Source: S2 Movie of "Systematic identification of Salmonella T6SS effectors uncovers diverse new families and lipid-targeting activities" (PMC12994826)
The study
The authors search about 10,000 Salmonella genomes for candidate effector proteins delivered by the T6SS, a contact-dependent machine that bacteria use to inject proteins into other cells. They pick one candidate, Tox-Act1, and test what it does to bacteria.

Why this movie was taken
To follow growth and shape of single cells when the candidate is made inside them. Escherichia coli DH5α carries the plasmid pBRA SP-Tox-Act1, in which a signal peptide (SP) sends the protein to the periplasm and an arabinose-controlled promoter drives it. Here the cells are on an LB agar pad with 0.2% L-arabinose (expression induced); the companion S1 Movie uses 0.2% D-glucose (expression repressed). Single panel, greyscale transmitted light taken with a 63x phase objective; no fluorescent marker is described. The clock is hh:mm, from 00:00 to 05:10; 32 frames suggest about 10 min per frame, although the methods state 15 min. Scale bar 5 µm.

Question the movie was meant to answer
How do the growth, shape and integrity of individual E. coli cells behave over time when periplasmic Tox-Act1 is induced?

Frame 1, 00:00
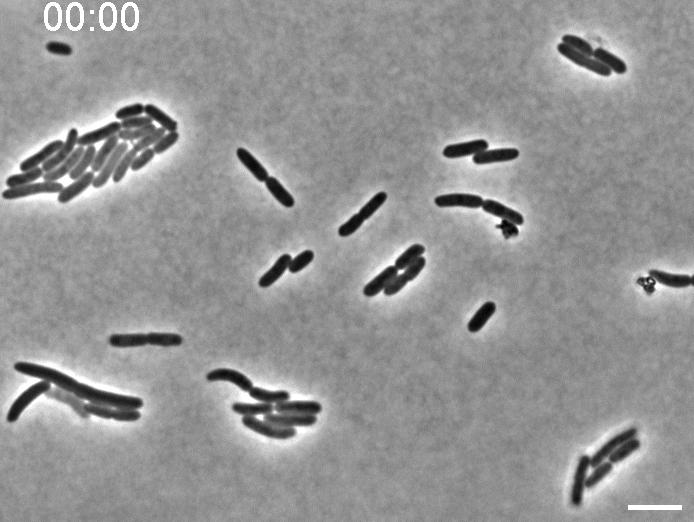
These are E. coli rods whose shape depends on the peptidoglycan sacculus, a mesh in the periplasm between the inner and outer membranes that holds back turgor. To grow, a rod inserts new wall along its sides while enzymes cut old bonds; to divide, the FtsZ-organised divisome builds a septum at midcell and amidases split the daughters apart. Arabinose in the pad acts through AraC to switch on SP-Tox-Act1, and the signal peptide routes the product into the periplasm. The experiment asks whether the toxin disturbs the envelope there: failed elongation, failed separation, loss of rod shape or lysis would each point to a different weak step.

At the start, the population looks mostly healthy and proliferating. Nearly all cells are phase-dark, meaning their dense cytoplasm is retained, and many are end-to-end pairs or carry a midcell constriction, so division is under way or just finished. Small side-by-side groups are probably recent siblings. There is already variation: one chain or filament of about 12 µm lies beside a pale, ghost-like cell that has probably lost its contents. The paler cells inside the largest cluster may only reflect phase optics in a crowded group. Neither oddity can yet be assigned to the toxin.

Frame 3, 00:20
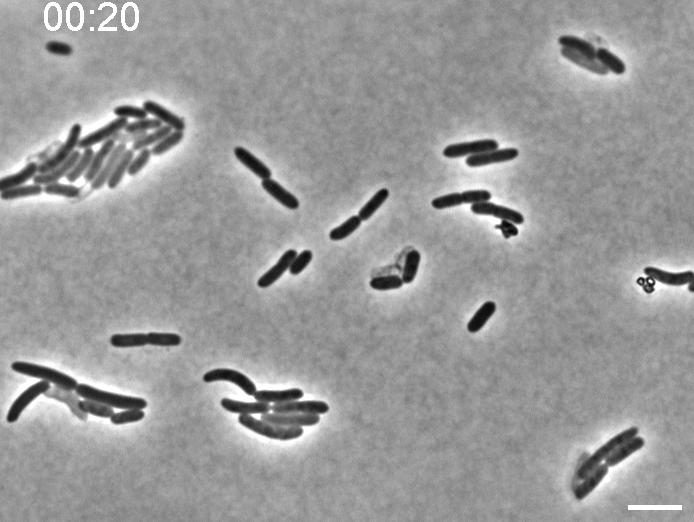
Some cells are now losing envelope integrity while others keep growing and dividing. In the central four-cell group, two siblings lyse between 00:10 and 00:20, leaving crumpled pale remnants, and the two surviving dark cells swing apart. In the upper-right trio, by contrast, the long cell pales by 00:10 but keeps its rod outline, so it has probably leaked cytoplasm through a breached membrane while its sacculus still holds shape. More ghosts appear at the edges of the large cluster and in the lower-right group.

These deaths fit periplasmic toxin action, but shape alone cannot separate membrane damage from wall cleavage. Sibling differences probably reflect uneven arabinose uptake or toxin dose. Lysis this early needs either fast induction or some toxin made before imaging; part of it may also be background, since one cell in the glucose-repressed companion empties by 00:20 too.

The divisome still works in survivors: a central cell deepens its constriction, and the lower-left 12 µm chain resolves into two cells, so it was dividing rather than a blocked filament.

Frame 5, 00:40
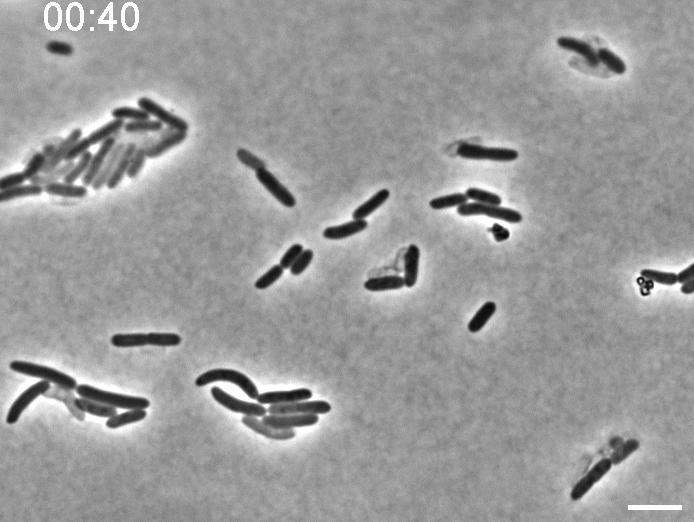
Lysis keeps removing individual cells while their siblings grow, so Tox-Act1 is not arresting the whole population at once. Between 00:20 and 00:30, one cell of the pair above and right of the centre bursts to a wispy remnant; by 00:40 its dark sister is constricting. In the end-to-end pair above and left of the centre, one cell pales by 00:40 yet remains a shorter rod, probably shrunken as turgor fell. In the lower-right group, a long cell collapses by 00:40 and leaves a rounded body about 1.3 µm across beside its fragments, perhaps cytoplasm still enclosed by membrane.

The upper-right ghost holds its rod shape through 00:30, then crumples by 00:40. Membrane failure can therefore precede collapse of the sacculus. Continued wall cleavage could explain the delay, but so could the dead cell's own autolysins, so the toxin's target stays open.

The divisome and amidases still finish division: a rod left of centre separates into two cells, and a chain right of centre resolves into daughters. Survivors beside the central ghosts also lengthen. However, two short isolated rods keep their length, and the waisted single rod above the lower-left group shortens slightly, so some cells have stalled without lysing.

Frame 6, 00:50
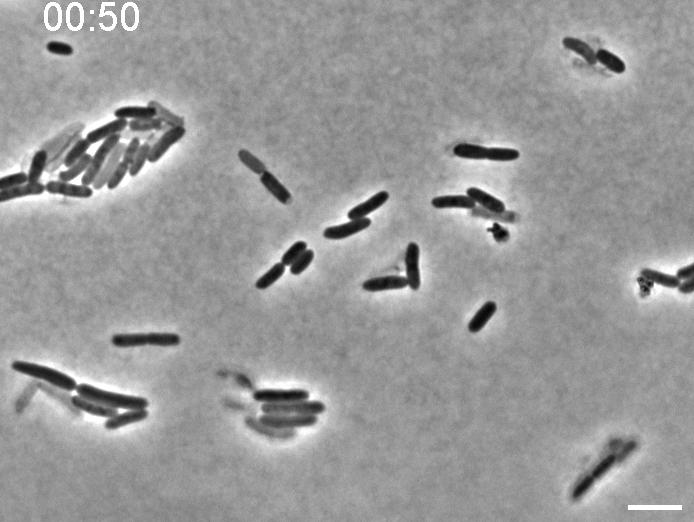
Lysis accelerates and strikes several of the largest, apparently growing cells. In the lower-centre group, two long, bowed rods, dark and intact at 00:40, are reduced to pale remnants by 00:50, so their sacculi no longer contain the cytoplasm. The bowed cell at lower left also becomes a pale, narrower ghost. The long cell in the trio right of centre and one at the tip of the large cluster empty as well.

The two daughters of the lower-left chain and the isolated rods stay dark and hardly change length. This contrast suggests that active growth increases vulnerability, either because envelope expansion exposes the damage or because active cells make more Tox-Act1. Bowing might reflect uneven wall weakness, but neighbours pushing could also cause it.

Two other cells seem to be losing turgor without bursting: the dark partner in the pair above and left of the centre shortens by about a fifth and shows a pale cap at one pole, and an upper-right cell turns grey. Division still proceeds, as the survivor of the burst pair, above and right of the centre, deepens its midcell constriction.

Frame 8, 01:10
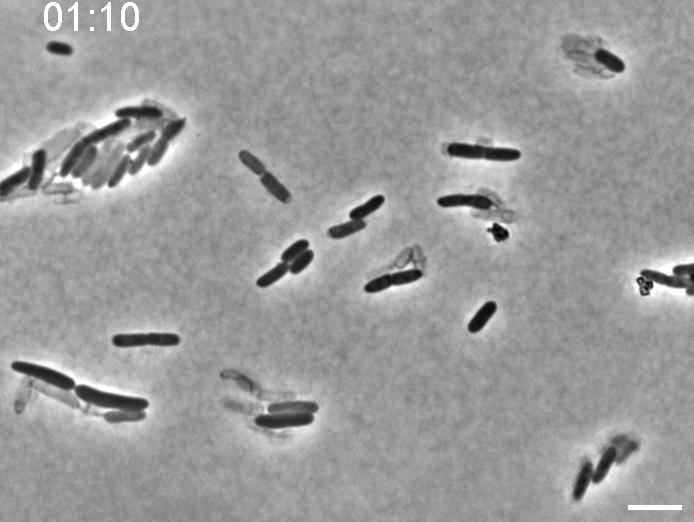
Tox-Act1-expressing cells continue to fail one by one, by an abrupt or a graded route. The upright sibling near the centre, the top rod of the lower-centre group and two rods on the lower edge of the large cluster are dark at 00:50 but emptied by 01:00; a cell in the trio right of centre follows by 01:10. Loss of contents within a single frame points to sudden envelope rupture.

The grey upper-right cell changes shape as it empties: by 01:00 its rod is replaced by a pale, two-lobed sac roughly twice as wide, which fades by 01:10. The sacculus has either opened and spread or folded over, so rod shape is not always preserved at death.

The dark partner above and left of the centre instead pales progressively without bursting, and its pale polar cap persists, suggesting cytoplasm retracted from the wall. In the pair just above the centre, one cell shortens and pales between 01:00 and 01:10. Both fit leakage and turgor loss inside a largely intact sacculus.

The divisome still works: the surviving central sibling now has a deep midcell constriction. The lower-left chain daughters and isolated rods remain intact but do not grow, so their survival still fits a link between growth and vulnerability.

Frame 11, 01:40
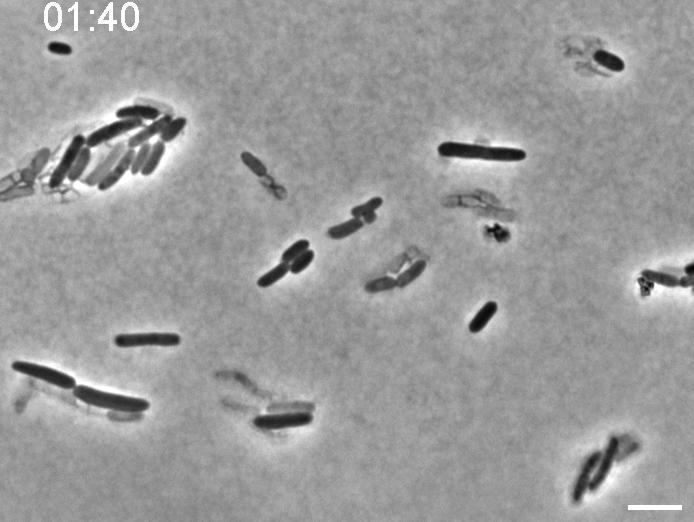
Tox-Act1-expressing cells keep dying individually, and one now shows a local breach. In the pair just above the centre, the dark cell pales and shortens by 01:20 and gains a side protrusion that persists to 01:40. Turgor probably pushed membrane or cytoplasm through a gap in the sacculus, which fits wall damage; since the bulge and the paling appear in the same frame, it could also be a consequence of failure.

Division gives no protection: the central siblings separate further and still look dark at 01:30, yet both are pale at 01:40. A shared inherited toxin dose or a flaw at their new poles could explain this near-synchrony. The last dark cell of the trio right of centre empties abruptly by 01:20, whereas the grey partner above and left of the centre pales further and crumples by 01:40.

Wall synthesis continues elsewhere. A cell at the tip of the large cluster completes division, and some grey neighbours lengthen, so their greyness need not mean leakage. The survivor above and right of the centre extends from about 7 to 8 µm, but its midcell constriction, about 0.8 µm wide at 01:00, has opened to about 1.1 µm by 01:40 while its flanks stay at 1.2 µm. It seems to have elongated through an unfinished division rather than closing the septum. The lower-left pair remains intact and static.

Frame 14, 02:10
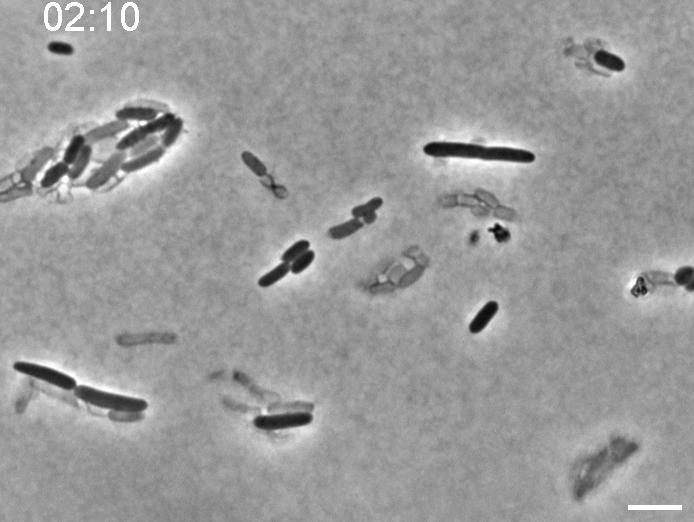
Growth and lysis continue side by side, and one rod offers a clue to how the envelope fails. The single waisted rod above the lower-left pair never grew: it shrinks steadily from about 6.8 µm at the start to 6.0 µm at 01:50, still dark, shows a faint bump at midcell, then empties by 02:00 into a ghost that keeps its rod outline. A local weak spot, perhaps at the division site, probably gave way. This death also shows that lysis does not require elongation.

The central siblings, already pale, lose most of their remaining contents by 01:50-02:00. The lower-right pair empties in stages by 02:10. In the large cluster, a mottled cell empties by 01:50 and a long neighbour fades from 02:00. Another cell there is now mottled, possibly because its cytoplasm is condensing unevenly.

Elongation and division persist: the long upper-right cell grows from about 8 to 10 µm with only a shallow midcell notch, and a long cell in the cluster divides by 01:50. The long cell's survival so far shows that growth does not bring immediate rupture either. The lower-left pair remains static.

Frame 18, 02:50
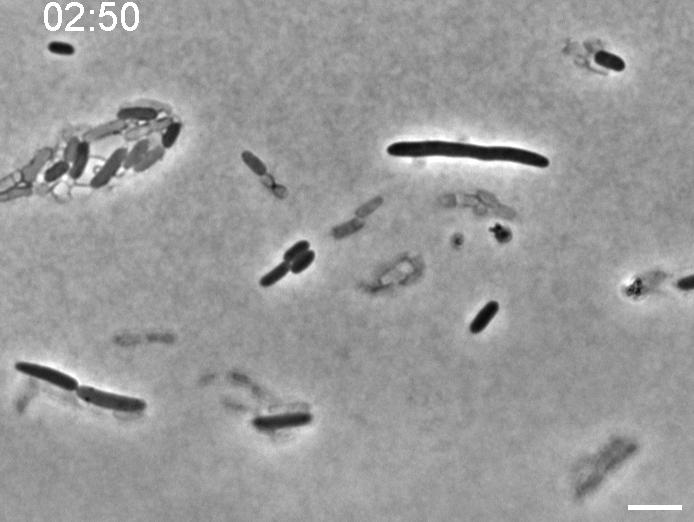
The long upper-right cell now shows that Tox-Act1 has not shut down wall synthesis everywhere: it elongates from about 10 to 15 µm, stays dark and gently undulates at a constant width of about 1.2 µm, but builds no visible septum. Its sidewall machinery is working while division lags. Envelope stress or an SOS-type block could cause that, or this cell may simply carry little toxin. The shallow notch seen earlier has not led to division.

Lysis continues elsewhere. In the large cluster, the mottled cell near the tip empties by 02:30. The two daughters of the cell that divided by 01:50 stay dark until 02:40; by 02:50 one is pale and the other has shortened and greyed, so sisters again fail close together. In the grey pair just above the centre, the cell with the side protrusion loses its remaining contents by 02:20 and the protrusion disappears. The rod ghost above the lower-left pair thins, then parts at midcell, where its bump appeared, supporting a local weak site.

In the long-static lower-left pair, one sister becomes greyer and slightly shorter by 02:40 and shows a small dark spot, so lack of growth does not guarantee a stable cytoplasm. Several short single cells remain dark and static.

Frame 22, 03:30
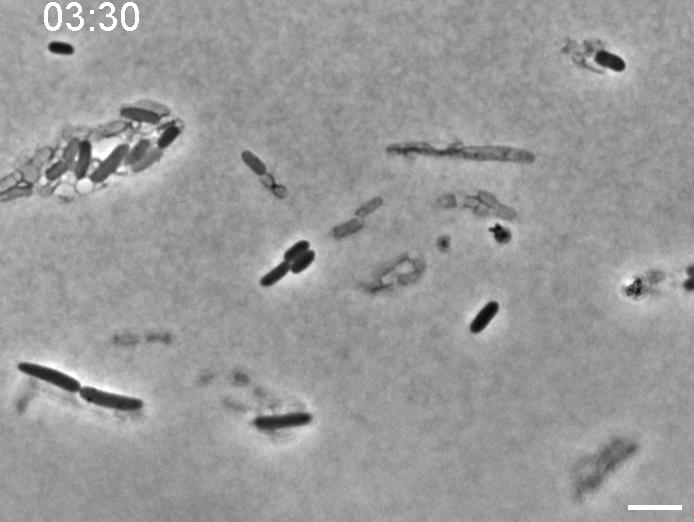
The long upper-right cell finally fails after outgrowing everything around it. It keeps building sidewall, lengthening from about 15 µm at 02:50 to 18 µm at 03:10 with no completed septum, then empties within one frame interval by 03:20. Until then its length had doubled about every 85-90 min since 01:10, not far from the roughly 75 min of a growing group in the glucose-repressed companion, so elongation was nearly normal up to the frame before rupture. The ghost is about a fifth shorter, as expected when turgor vanishes and the stretched sacculus recoils. One half keeps a tubular outline while the other crumples up to a kink near midcell, so the envelope probably gave way locally in or beside that damaged half. Its death was delayed rather than avoided, which fits either a link between growth and rupture or late toxin accumulation.

In the large cluster, several cells pale or shrink further and gaps widen. The lower-left pair stays intact and shortens slightly, and the sister that had greyed becomes denser again, so its paling was not the start of emptying. The central trio and short single cells stay dark and static, fitting dormancy or low toxin production.

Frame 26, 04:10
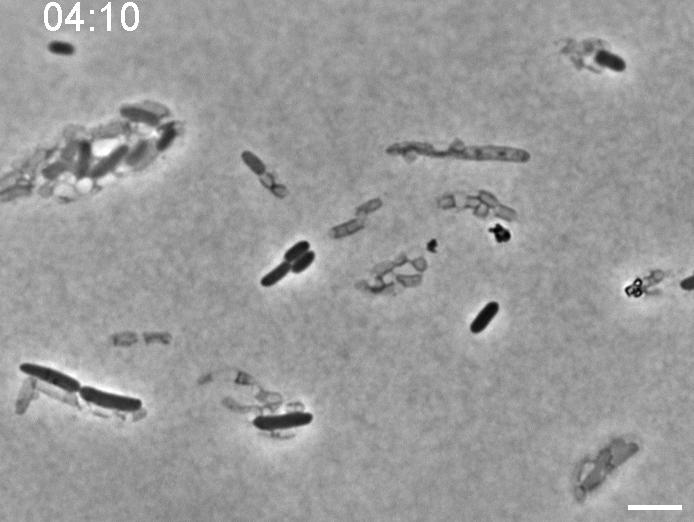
The population has almost stopped changing: the actively growing cells have emptied, and those left neither elongate nor divide. Over these 40 minutes, roughly half a doubling time for the growing cells of the glucose-repressed companion, the central trio and the isolated rods keep their size and dark cytoplasm; most had already been static for hours. They probably persist because dormancy or low Tox-Act1 production puts little demand on their envelopes, although a sublethal dose that blocks growth would look the same. A few cells in the glucose companion also stop growing, so arrest need not come from the toxin.

In the lower-left pair, the sister that had kept its density pales slightly at 03:40 and shows two small dark spots that stay in place. They could be condensed cytoplasm or aggregates, but particles lying on the cell could look the same.

At the right edge, two dark cells are present through 03:50 but only one remains by 04:00. Its neighbour may have lysed, or the pair may simply have shifted across the boundary.

The long upper-right ghost and the older remnants keep tubular, segmented outlines well after emptying, so the toxin has not dissolved the whole envelope. Phase contrast cannot tell whether sacculus or outer membrane maintains them.

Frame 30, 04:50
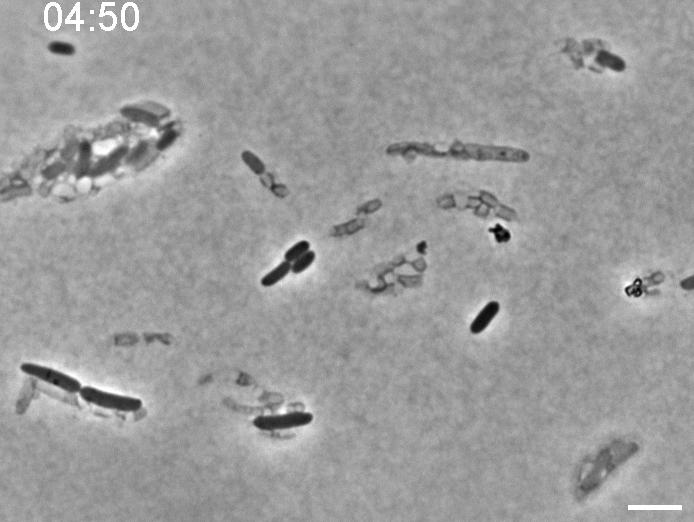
The culture has reached a near-standstill: no intact cell clearly elongates, divides or bursts over these 40 minutes. The central trio and the isolated rod to its right keep their size and dense cytoplasm, which strengthens the view that the survivors are non-growing. Dormancy, low toxin production and growth arrest by a sublethal dose still cannot be told apart, and nothing here shows that these cells could regrow.

Intact outlines do not guarantee stable cytoplasm. The survivor beside the upper-right remnants loses about an eighth of its phase contrast between 04:10 and 04:50, and the cell at the right edge about a fifth, while the isolated rod does not change. The decline is progressive and not shared by that rod, so it probably reports slow leakage or loss of cytoplasmic density rather than focus. In the lower-left pair, the small dark spots persist in the same places and the cells' density holds steady.

The emptied cells keep their segmented or tubular outlines, so the remaining envelope is breaking down very little.

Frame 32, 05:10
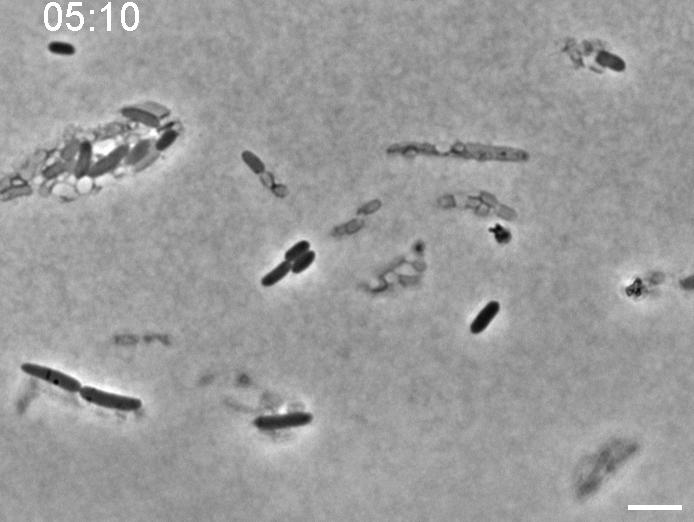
The surviving cells stay arrested to the end: none visibly elongates, divides or lyses in these last 20 minutes. The central trio and the isolated rod to its right keep their size and dense cytoplasm, so their membranes still hold, but viability is untested. The lower-left sisters keep nearly the same density and their small dark spots. The right-edge cell and the survivor beside the upper-right remnants remain paler than they were an hour earlier. Softer ghost outlines at 05:10 come with a focus shift, so no new breakdown of remnants can be inferred.

Over the whole movie, cells induced for periplasmic Tox-Act1 mostly remained rods until they emptied, often abruptly and sometimes after local bulging, and many had elongated or divided first. This favours failure of the envelope under turgor over a uniform block of growth or division, but it does not say which layer is attacked. The scarcity of general swelling differs from Tlde1a, a peptidoglycan-modifying effector produced the same way, whose cells enlarge, swell and lyse (PMC9638812), so primary membrane damage is at least as plausible as wall weakening. The glucose-repressed companion supports attribution to induction: its cells multiply into crowded colonies over the same time, with only occasional early lysis or paling.

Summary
E. coli withstands turgor by means of its peptidoglycan sacculus, which it must cut and extend to grow and divide. Here arabinose induces Tox-Act1, and its signal peptide directs it to the periplasm, between the two membranes and beside that wall. At 00:00 most cells were dense rods and many were dividing, although a pale cell and a faint remnant were already present. From 00:10 to 02:10 cells lysed individually while others elongated and divided. Many emptied within one frame interval, whereas others first turned grey and shrank. A few showed local failure or loss of rod shape: a rounded body at 00:40, a broad sac at 01:00, a side protrusion at 01:20-01:40, and a midcell bump at 01:50 followed by emptying at 02:00. One exceptional cell let its midcell constriction open, grew to about 18 µm by 03:10 and was empty by 03:20. After that the remaining dense cells no longer grew; several were still intact at 05:10, though two had slowly paled. Ghosts often kept tubular outlines for hours. The pattern shows failure of the envelope under turgor, but not whether the wall or a membrane is hit first.

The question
The movie largely answers it. Growth is uneven: some rods elongate and divide early, others stall, and almost none grows after 03:20. Shape stays mostly rod-like until contents are lost, with occasional bowing, bulging or filamentation rather than general swelling or rounding. Integrity fails progressively and asynchronously: cells are dense at 00:00, fragments and ghosts are present at 00:50, ghosts are widespread by 02:10, the longest cell is emptied at 03:20, and a few dense survivors remain at 05:10. In the glucose-repressed companion, cells multiply into crowded colonies over the same period. It contains one early lysis and a few cells that pale or never grow, so single deaths or dormant cells need not be due to Tox-Act1, but the mass lysis follows induction. A catalytically inactive mutant and a viability test would still be needed to tie the deaths to its activity, and phase contrast cannot identify its target. Induced SP-Tlde1a, a peptidoglycan-modifying effector, makes cells enlarge, swell and lyse (PMC9638812); the scarcity of swelling here keeps a primary membrane attack fully in play.

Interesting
1. Survivors include cells that divided and then stopped. The central trio was two cells at 00:00 and three by 00:40, then stayed static and shrank slightly. This suggests arrest rather than initial dormancy. Arrest may protect the envelope, but imperfectly: one rod that never grew shrank by about an eighth and then emptied at 02:00. Tagged Tox-Act1, a growth reporter and transfer to glucose would separate low dose, sublethal arrest and persistence.

2. The longest cell seems to have abandoned division. Its midcell narrowed to about 0.8 µm at 00:50-01:00, reopened to about 1.1 µm by 01:40, and the cell then elongated at a nearly normal rate before emptying along its whole length. A septum that failed or was breached is plausible, although focus limits the width measurement. FtsZ, membrane and SOS reporters would test this.

3. Bright bodies between the large cluster's ghosts are visible by 02:10 and look rounded by about 03:10; they remain at 05:10. They are brighter than the surrounding pad, so they contain little dense cytoplasm. They could be membrane vesicles or swollen remnants, or just gaps brightened by the phase halo. My confidence is low. Membrane dye, fluorescent D-amino acids and osmotic protection would help distinguish these.

